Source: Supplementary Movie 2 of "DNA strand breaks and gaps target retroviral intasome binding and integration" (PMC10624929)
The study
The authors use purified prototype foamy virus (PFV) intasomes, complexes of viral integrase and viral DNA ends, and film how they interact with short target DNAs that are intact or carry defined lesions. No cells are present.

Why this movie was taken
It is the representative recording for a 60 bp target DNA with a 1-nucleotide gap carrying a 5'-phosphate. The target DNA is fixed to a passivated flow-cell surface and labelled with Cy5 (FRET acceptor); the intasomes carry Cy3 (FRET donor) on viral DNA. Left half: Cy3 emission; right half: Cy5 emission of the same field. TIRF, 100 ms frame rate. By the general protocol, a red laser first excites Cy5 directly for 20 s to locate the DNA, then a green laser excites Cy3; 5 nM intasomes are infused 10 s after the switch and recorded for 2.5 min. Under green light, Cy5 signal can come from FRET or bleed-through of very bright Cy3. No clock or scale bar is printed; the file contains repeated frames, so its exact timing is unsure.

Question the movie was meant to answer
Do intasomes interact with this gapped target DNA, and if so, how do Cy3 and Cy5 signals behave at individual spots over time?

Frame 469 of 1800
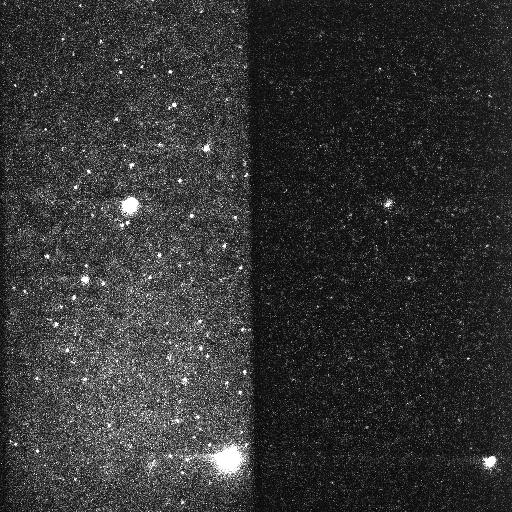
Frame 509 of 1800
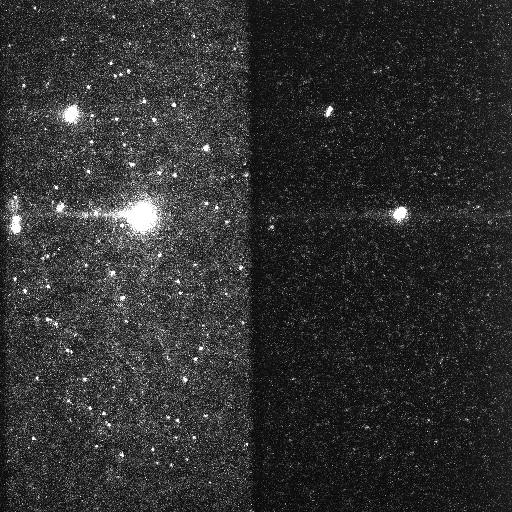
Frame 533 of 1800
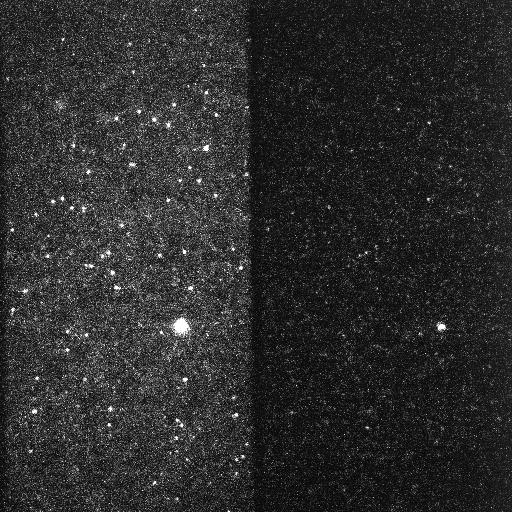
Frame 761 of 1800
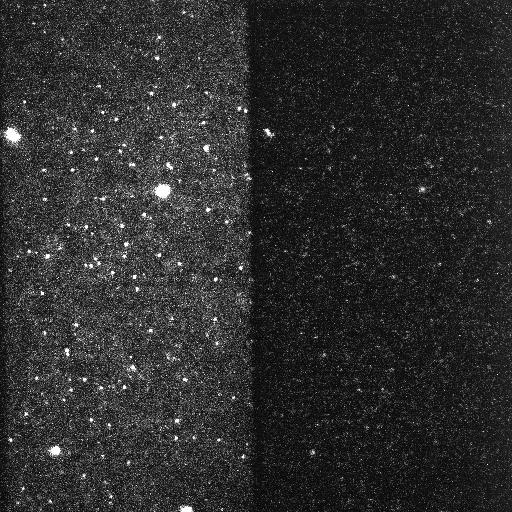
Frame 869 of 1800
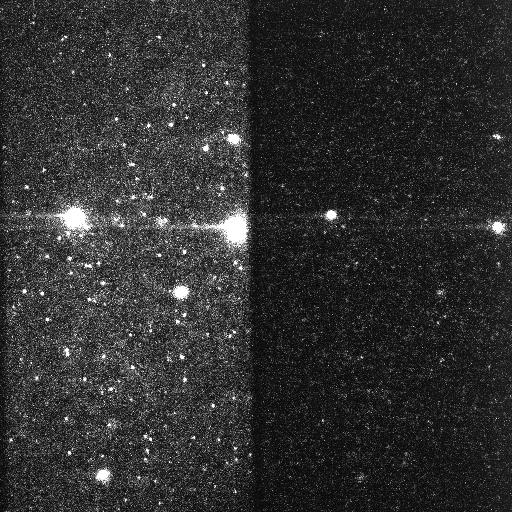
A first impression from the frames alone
A small long-held class carries about half of the bound time. The median visit is about 1.2 s and 89% last 2 s or less. Yet about 40 visits (2%) exceed 10 s, and visits over 5 s make up about half of paired bound time. One pair lasts from about 118 s to the end and another about 52 s. Inference: a single-step release would rarely give both, so there may be a second state after docking, such as a bent target seated in the active-site cleft, a strand-transfer complex, or a different subpopulation of DNA or intasome. Bleaching can only shorten these visits.

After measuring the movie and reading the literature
Some long viral-complex visits to gapped DNA end
On DNA with a one-nucleotide gap, most visits by the viral integration complex last under a second, but 28 of 1193 scored visits lasted over 5 seconds; 24 of those ended on film, and as a group the DNAs they left were visited again at about their earlier rate, so many do not look like permanent integration.

The deciding experiment is missing: dead or inhibited intasomes on this 5'-P gap were not filmed, so why visits are long is untested. One gapped-DNA movie, sampled every 0.3 s, carries the whole case.

I mapped the Cy5 DNA onto the Cy3 half and followed both dyes at 1003 DNA molecules, with 1761 empty positions and the intact-DNA movie as controls. Cy3 alone misleads: about a third of Cy3 visits over 10 s is surface sticking. Requiring energy transfer leaves 1193 visits of at least 0.6 s. Of these 28 exceed 5 s and 16 exceed 10 s; empty positions give none over 5 s. They hold 34% of bound time, not half. One lifetime fails under every setting, but a third component fits better still, so two discrete states are not proven.

The two named examples are not long releases. In one, Cy5 went dark after 52 s while the intasome stayed to the end; the other never ended. They match the paper's strand-transfer traces (Fig. 3b).

The more interesting group is the 24 of 28 that did end, on 23 DNAs. In 18 of 24 both signals fell at once; three re-lit within a second, one dimmed in steps, two kept residual Cy5. Long visits have the FRET and brightness of brief ones. If the ended visits were covalent integrations whose dye bleached, the gap should stay occupied. Instead visits came at 0.024/s afterwards and 0.026/s before. After removing crowded DNAs, quick returns and off-centre spots, 11 of 19 were revisited against 12.4 expected; the blocked fraction is 6% (0-39%), versus 11% for the same test after short visits. For visits over 10 s the result is weaker: the rate falls from 0.020 to 0.015/s (p=0.28), and up to 47% could be blocked.

The paper calls prolonged events strand transfer, supported by a blocked viral end on the 5'-OH gap. It fitted dwell times only from traces without prolonged events, with one exponential, which would hide a reversible long class. A reviewer suggested reversal at gaps; the authors say they never saw it. Nearest published lifetimes, 2-7 s on intact DNA, are single-exponential. Supplementary Fig. 8, which could show this tail, was unavailable.

I infer that many 5-50 s visits are reversible docking. Odd intasomes, reversed joining, and bleaching for some of the longest remain open. The test is to repeat the revisit count with ddA or inhibited intasomes on this gap.

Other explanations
1. STC then Cy3 bleaching: about 15% as main cause of ended visits. Against: revisit rate kept; at the pooled Cy3 loss time (64 s, includes departures) at most about 5 of 24 ends over 344 s. For: not excluded for up to 40% of all, or 47-56% of those >10 s; 306 fits it.

2. Half-site joining that reverses: about 10%. Would free the DNA as seen. Suggested by a reviewer; authors say never observed. Pixels cannot exclude it.

3. A subset of slow-releasing intasomes (misassembled): about 20%. Single-intasome Cy3 level argues against big aggregates; otherwise untested.

4. A fixed DNA subset: confinement to 10% or fewer of DNAs rejected for visits >3 s (3 repeat sites seen, 10 expected, 95% 7-14); 20% is marginal (3-10); 30% or more allowed.

5. Overlapping arrivals: under 5%. Simulation tau 0.54 s gives 1.6 visits >5 s; tau 0.75 s gives 17, which goes against me, but that tau does not fit the measured short visits (0.38-0.40 s). Flat one-intasome intensity also argues against.

6. Stuck Cy3: about a third of raw long Cy3 visits; 0 of 28 expected from controls with FRET.

7. One lifetime: rejected. A broad continuous spread of lifetimes is not rejected.

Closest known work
Nearest: PMC10624929 (source, opened). Same movie, prolonged FRET reported as STC. New here: 24 of 28 visits over 5 s end on film, one exponential fails, and the DNAs keep their visit rate afterwards.

PMC6802197 (2019, opened at lifetime passages): PFV on supercoiled DNA, contact lifetimes 3.0 s (A188D), 2.7 s (raltegravir), 6.9 s in Ca2+ where active-site binding is allowed, all single-exponential; STC irreversible. Same idea that engagement lengthens capture; different DNA and observable.

PMC4848512 (2016, opened at lifetime passages): single exponential 2.1 s on intact DNA, 2.9 s for D128N.

PMC13020977 (2026, opened at lifetime passages): MMTV 4.6 s, inactive mutant similar.

PMC6744463, PMC8050864, PMC6333793: search abstracts only, not opened.

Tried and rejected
Cy3-only dwell counts (contaminated by stuck Cy3). Drift and repeated frames. Threshold choice. Overlap at tau 0.54 s. Narrow DNA subset and rise with time: long fraction 5.1, 4.2, 3.2, 4.2% over four windows. Neighbouring DNA or quick blinks as source of revisits: filtered out, result held for >5 s. Longer visits after Cy5 loss (site 560): noticed, not tested. A check showed the wrong frames; replaced by a check.

